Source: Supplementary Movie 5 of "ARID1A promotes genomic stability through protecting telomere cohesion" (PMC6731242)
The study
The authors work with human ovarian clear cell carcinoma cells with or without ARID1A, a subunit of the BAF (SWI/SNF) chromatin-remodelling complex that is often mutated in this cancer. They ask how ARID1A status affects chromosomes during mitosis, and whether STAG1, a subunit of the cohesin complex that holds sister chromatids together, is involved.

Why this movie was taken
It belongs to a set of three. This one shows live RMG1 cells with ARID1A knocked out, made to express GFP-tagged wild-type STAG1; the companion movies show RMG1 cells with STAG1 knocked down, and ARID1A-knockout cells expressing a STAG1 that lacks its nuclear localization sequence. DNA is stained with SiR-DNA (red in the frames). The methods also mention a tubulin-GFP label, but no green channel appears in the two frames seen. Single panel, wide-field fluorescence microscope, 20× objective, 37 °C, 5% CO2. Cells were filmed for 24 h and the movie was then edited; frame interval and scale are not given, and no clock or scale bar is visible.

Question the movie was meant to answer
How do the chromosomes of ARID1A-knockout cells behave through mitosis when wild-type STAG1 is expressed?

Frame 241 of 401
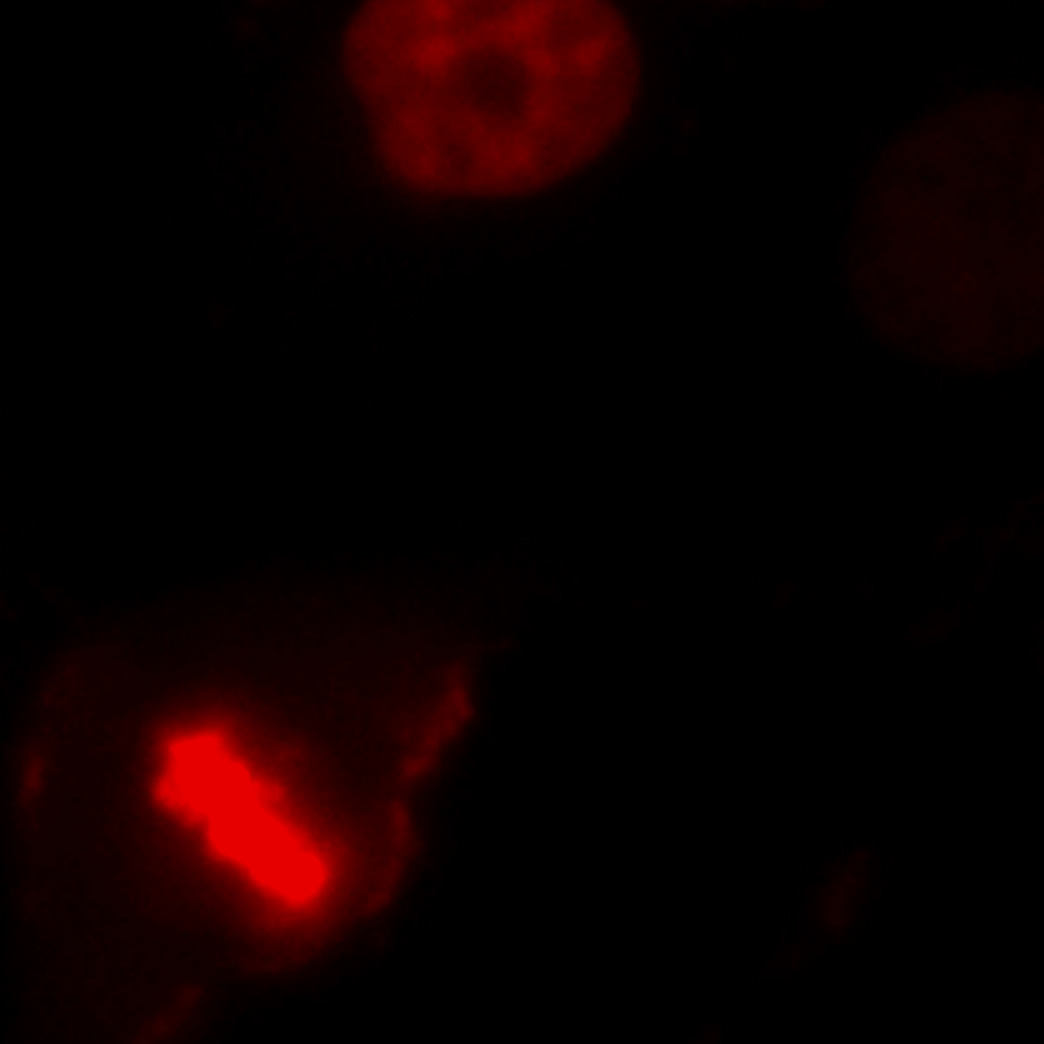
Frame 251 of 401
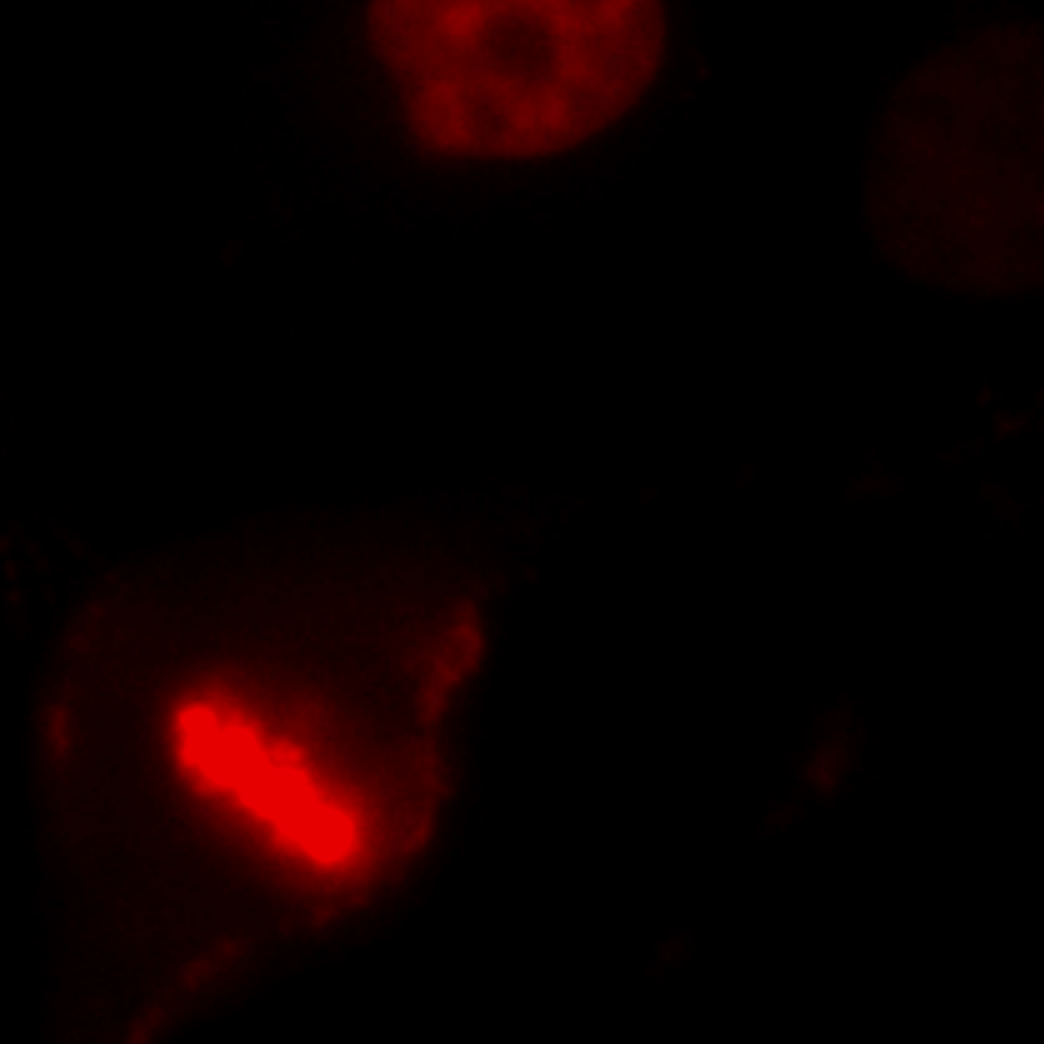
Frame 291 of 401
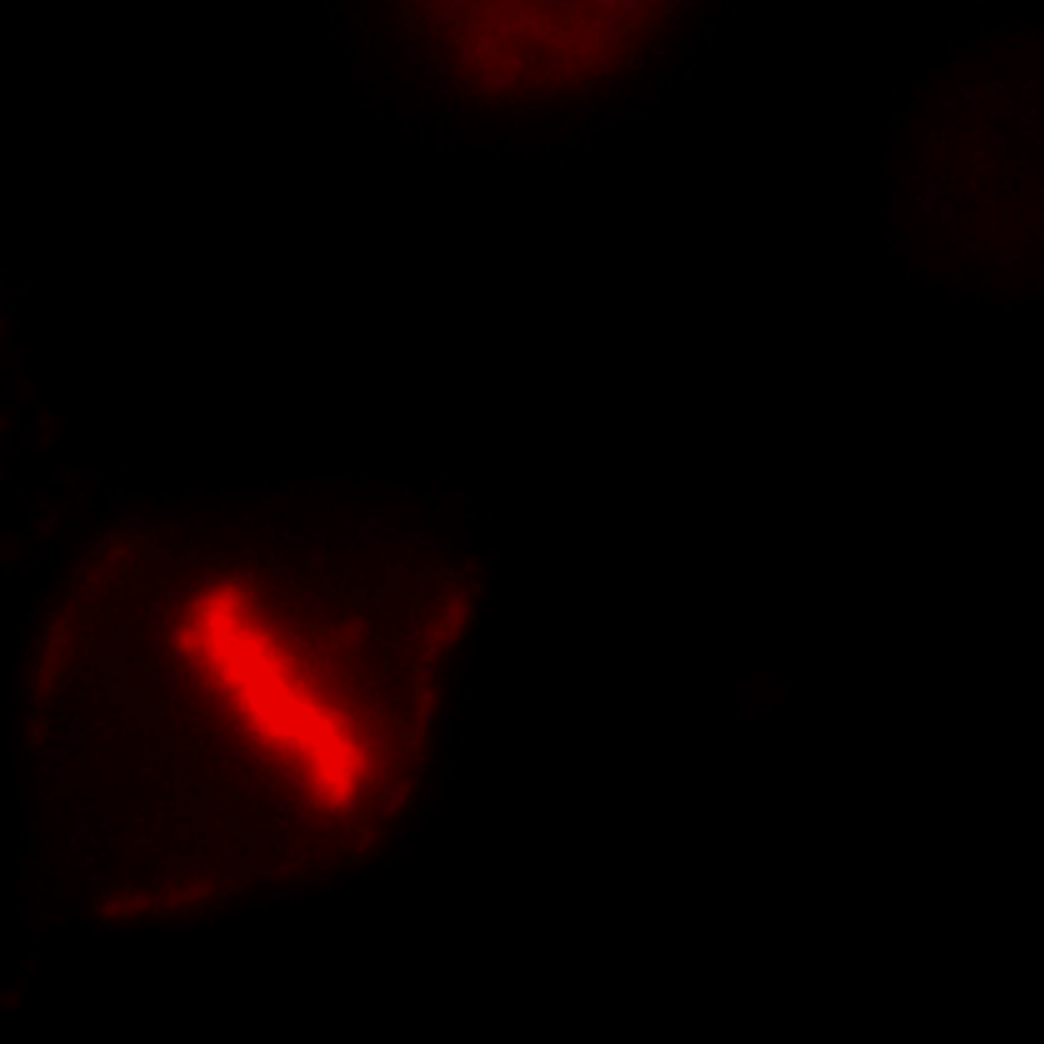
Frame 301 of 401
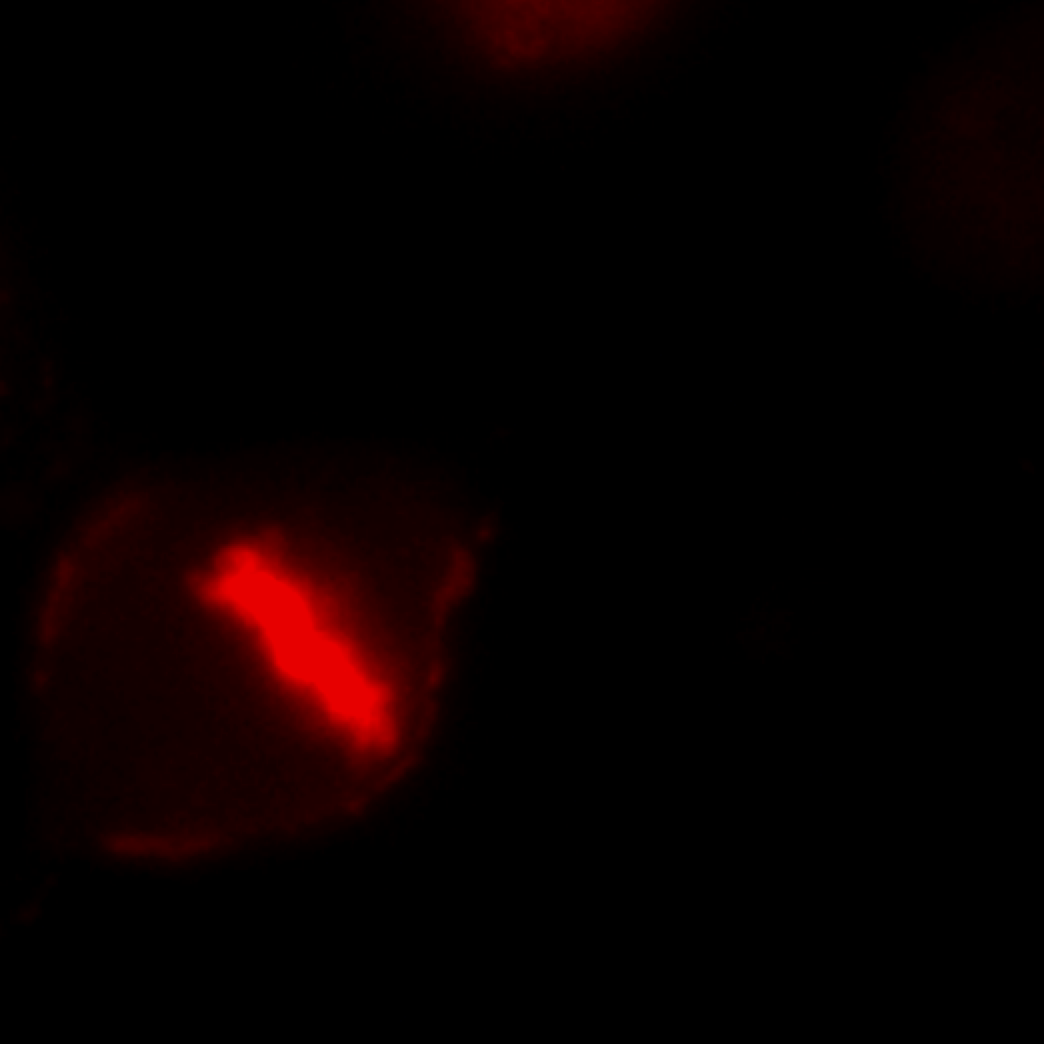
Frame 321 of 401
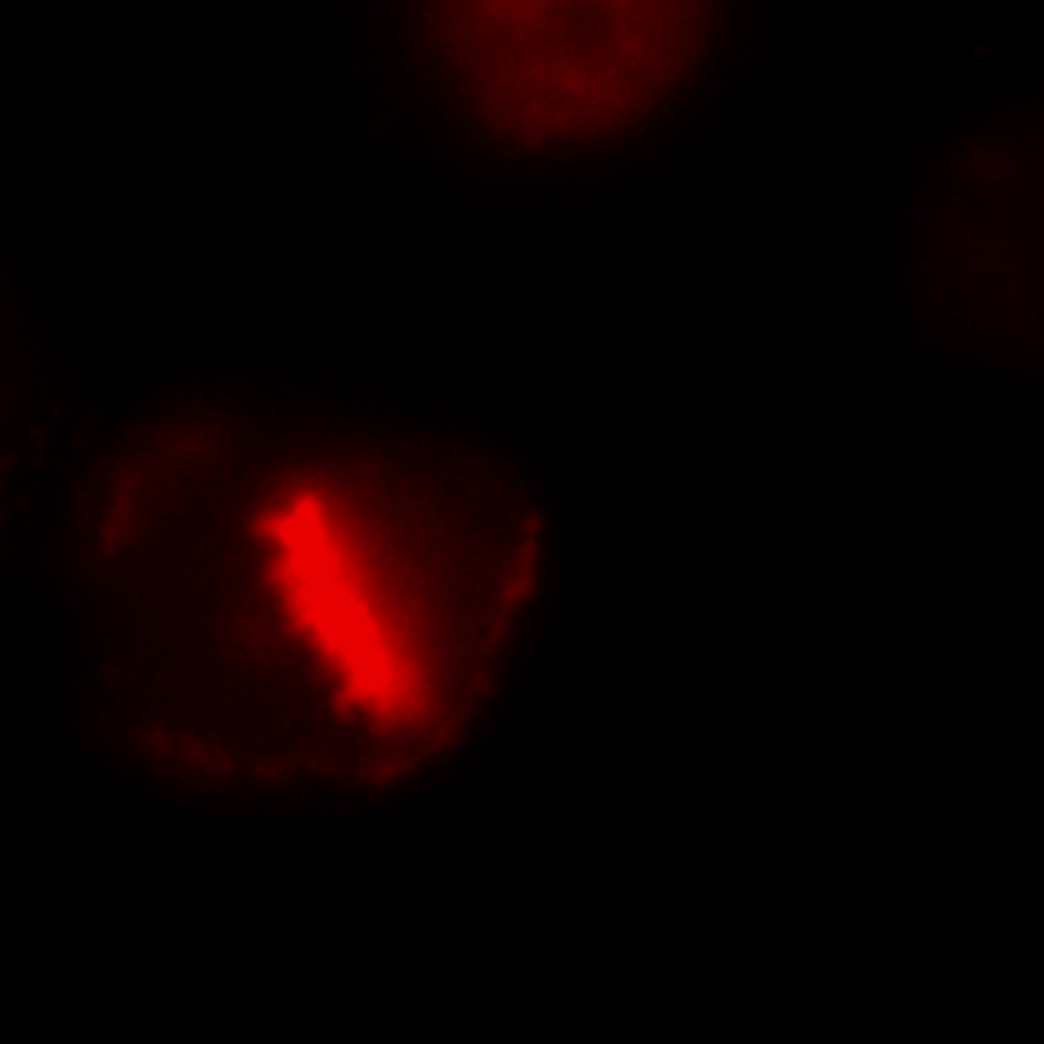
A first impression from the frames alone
Faint DNA-dye spots appear off the plate toward one pole, then toward the other, and the last is gone just before the sisters part. Seen: a clump and a fainter spot lie on one face at 251, and a strand stands well off that face at 286-291. A blurred spot then lies off the opposite face around 343-351. By 378 it is no longer evident, and the plate is splitting at 389. Established: one poorly attached chromosome near a pole can keep the spindle checkpoint active. Inference: one or more late chromosomes may have held back anaphase. A more unusual option is that a single chromosome or acentric fragment crossed the plate and switched poles. ARID1A-knockout cells given STAG1 might then still have an attachment problem even though segregation ends cleanly. Dye-bearing organelles near the poles or chromosomes passing through focus are real alternatives.

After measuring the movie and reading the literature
Late chromosomes stray from plate before division
In the one cell filmed (1 of 1), a cancer cell given back the cohesin subunit STAG1, small bits of stained DNA stick out from one face of the lined-up chromosomes and minutes later from the other face, and are gone shortly before the chromosomes part; the cause is untested, but late-settling ordinary chromosomes are the likeliest.

What could not be tested comes first. There is no kinetochore, checkpoint or organelle marker, no z-stack and only one cell. Whether the spots are chromosomes, and whether they delay anaphase, is therefore inference.

Before a human cell divides, its chromosomes gather on a plate midway between the spindle poles, and stragglers commonly arrive late. In this ARID1A-knockout cell given wild-type STAG1 (1 of 1), DNA-dye bodies do stand off the plate. The file contains 41 images, each repeated ten times, probably 2 min apart judging by the matching Fig. 5m panels. A sharp body lies on the upper-right face in two successive images (281-300), 88 then 99 px from the midline, with nothing comparable on the other face. It is absent in the next image. At 311-320 a compact body is on the opposite face at 73 px. Those 3 of 14 images are secure. Blurred material seen on that face at 321 and 341-370 is visible by eye, but the statistic does not secure it, and 331 shows nothing. Nothing is evident at 371-380, and sisters are apart at 391. The 251 spot is weak. The first reader put the change of side too late, and 'ends cleanly' needs a caveat: a faint spot, perhaps a trailing arm, lies beside one daughter set at 391-400 and is gone at 401.

The likeliest reading is late-arriving or oscillating chromosomes, or long arms, as in ordinary mitosis: the sharp bodies touch the plate and follow a prometaphase with many loose chromosomes. Against whole chromosomes, the sharp bodies carry only about 0.3-0.5% of plate signal, an underestimated figure. Similar bodies appear in 3 of 4 other usable movies, one cell each, knockout or mutant; the clearest parental cell lacks them, but its neighbour has scattered chromosomes. These counts say nothing about genotype.

One chromosome crossing to the other half-spindle is possible but never seen. A checkpoint delay is unsupported: about 36 min from early prometaphase to separation is unremarkable. Organelles are unlikely for the sharp bodies, though dye-bearing granules exist in Movie 6; focus may explain some fading.

The paper shows this cell as a rescue (Fig. 5m) and scores bridges and lagging chromosomes; the passages read do not report metaphase alignment. Supplementary Fig. 5 panels were not viewed. The behaviour is well documented (PMC9101661; PMC6359495). No ARID1A or STAG1 report of it came up in the searches. I judge it a true but ordinary event in one cell.

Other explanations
1. One chromosome (or acentric fragment) crossed the plate and switched poles: about 10%. For: R body at +99 px at 291-300, L body at -73 px at 311-320, with one image between; low dye content suits a fragment. Against: the crossing itself is never seen (0 images), t shifts by about 30 px, later L material is blurred.
2. Poorly attached chromosome(s) holding the checkpoint on, a residual defect despite STAG1: about 10%. For: last off-plate signal at 361-370, 10-20 min before anaphase is over the plate, then a gap spot at 391. Against: with n=1 the order is expected in any mitosis; 36 min is ordinary (HeLa controls 42 min) and below the mean lengths in Fig. 3m (about 50 parental, 65 KO; definition not given, so not directly comparable).
3. Dye-bearing organelles or focus: about 10%. For: SiR-labelled granules exist (clear in Movie 6), L material is blurred, the plate halo is asymmetric. Against: the sharp bodies join the plate and nearby cytoplasm is smooth. Focus may explain fading at 331-340.
Noise or compression is rejected for the 3 sharp images; not for 251.

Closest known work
Nearest opened: PMC9101661, a review of polar, unaligned and misaligned (oscillating) chromosomes in human cells, which also notes unaligned chromosomes in high-grade serous ovarian carcinoma. Same kind of behaviour; no ARID1A. What is left as new is only that it is visible in one ARID1A-KO + STAG1 cell.
PMC6359495 (opened): in HCT116 and HeLa, late-aligning chromosomes lag more often in anaphase. Same: late off-plate body, then a faint gap spot. Differs: chromokinesin depletion, tracked chromosomes, many cells.
PMC5732777 (opened): PARP inhibition causes alignment problems, anaphase delay and cohesion loss; drug-induced and stronger.
PMC6086874 (opened): ARID1A loss raises AURKA; no matching alignment result in the passages read.
PMC5372006 (not opened; abstract): congression review.
PMC5531830 (not opened; abstract): STAG1 loss in STAG2-mutant cells.

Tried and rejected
Treating every frame as a time point (they are 10x repeats). A first residual search from s=55 px, because maxima at s=±56 are plate edge and at s=139 the cell edge. Securing the blurred L material by statistic (failed: under about 2.5 sd or at the window edge). Movie 4 as STAG1-knockdown comparison (decoded black). Movie 1 as a clean negative (one clear cell, and a neighbour with scattered chromosomes). Claiming a checkpoint delay (n=1, no matched timing). Estimating chromosome size from dye (plate clipped).

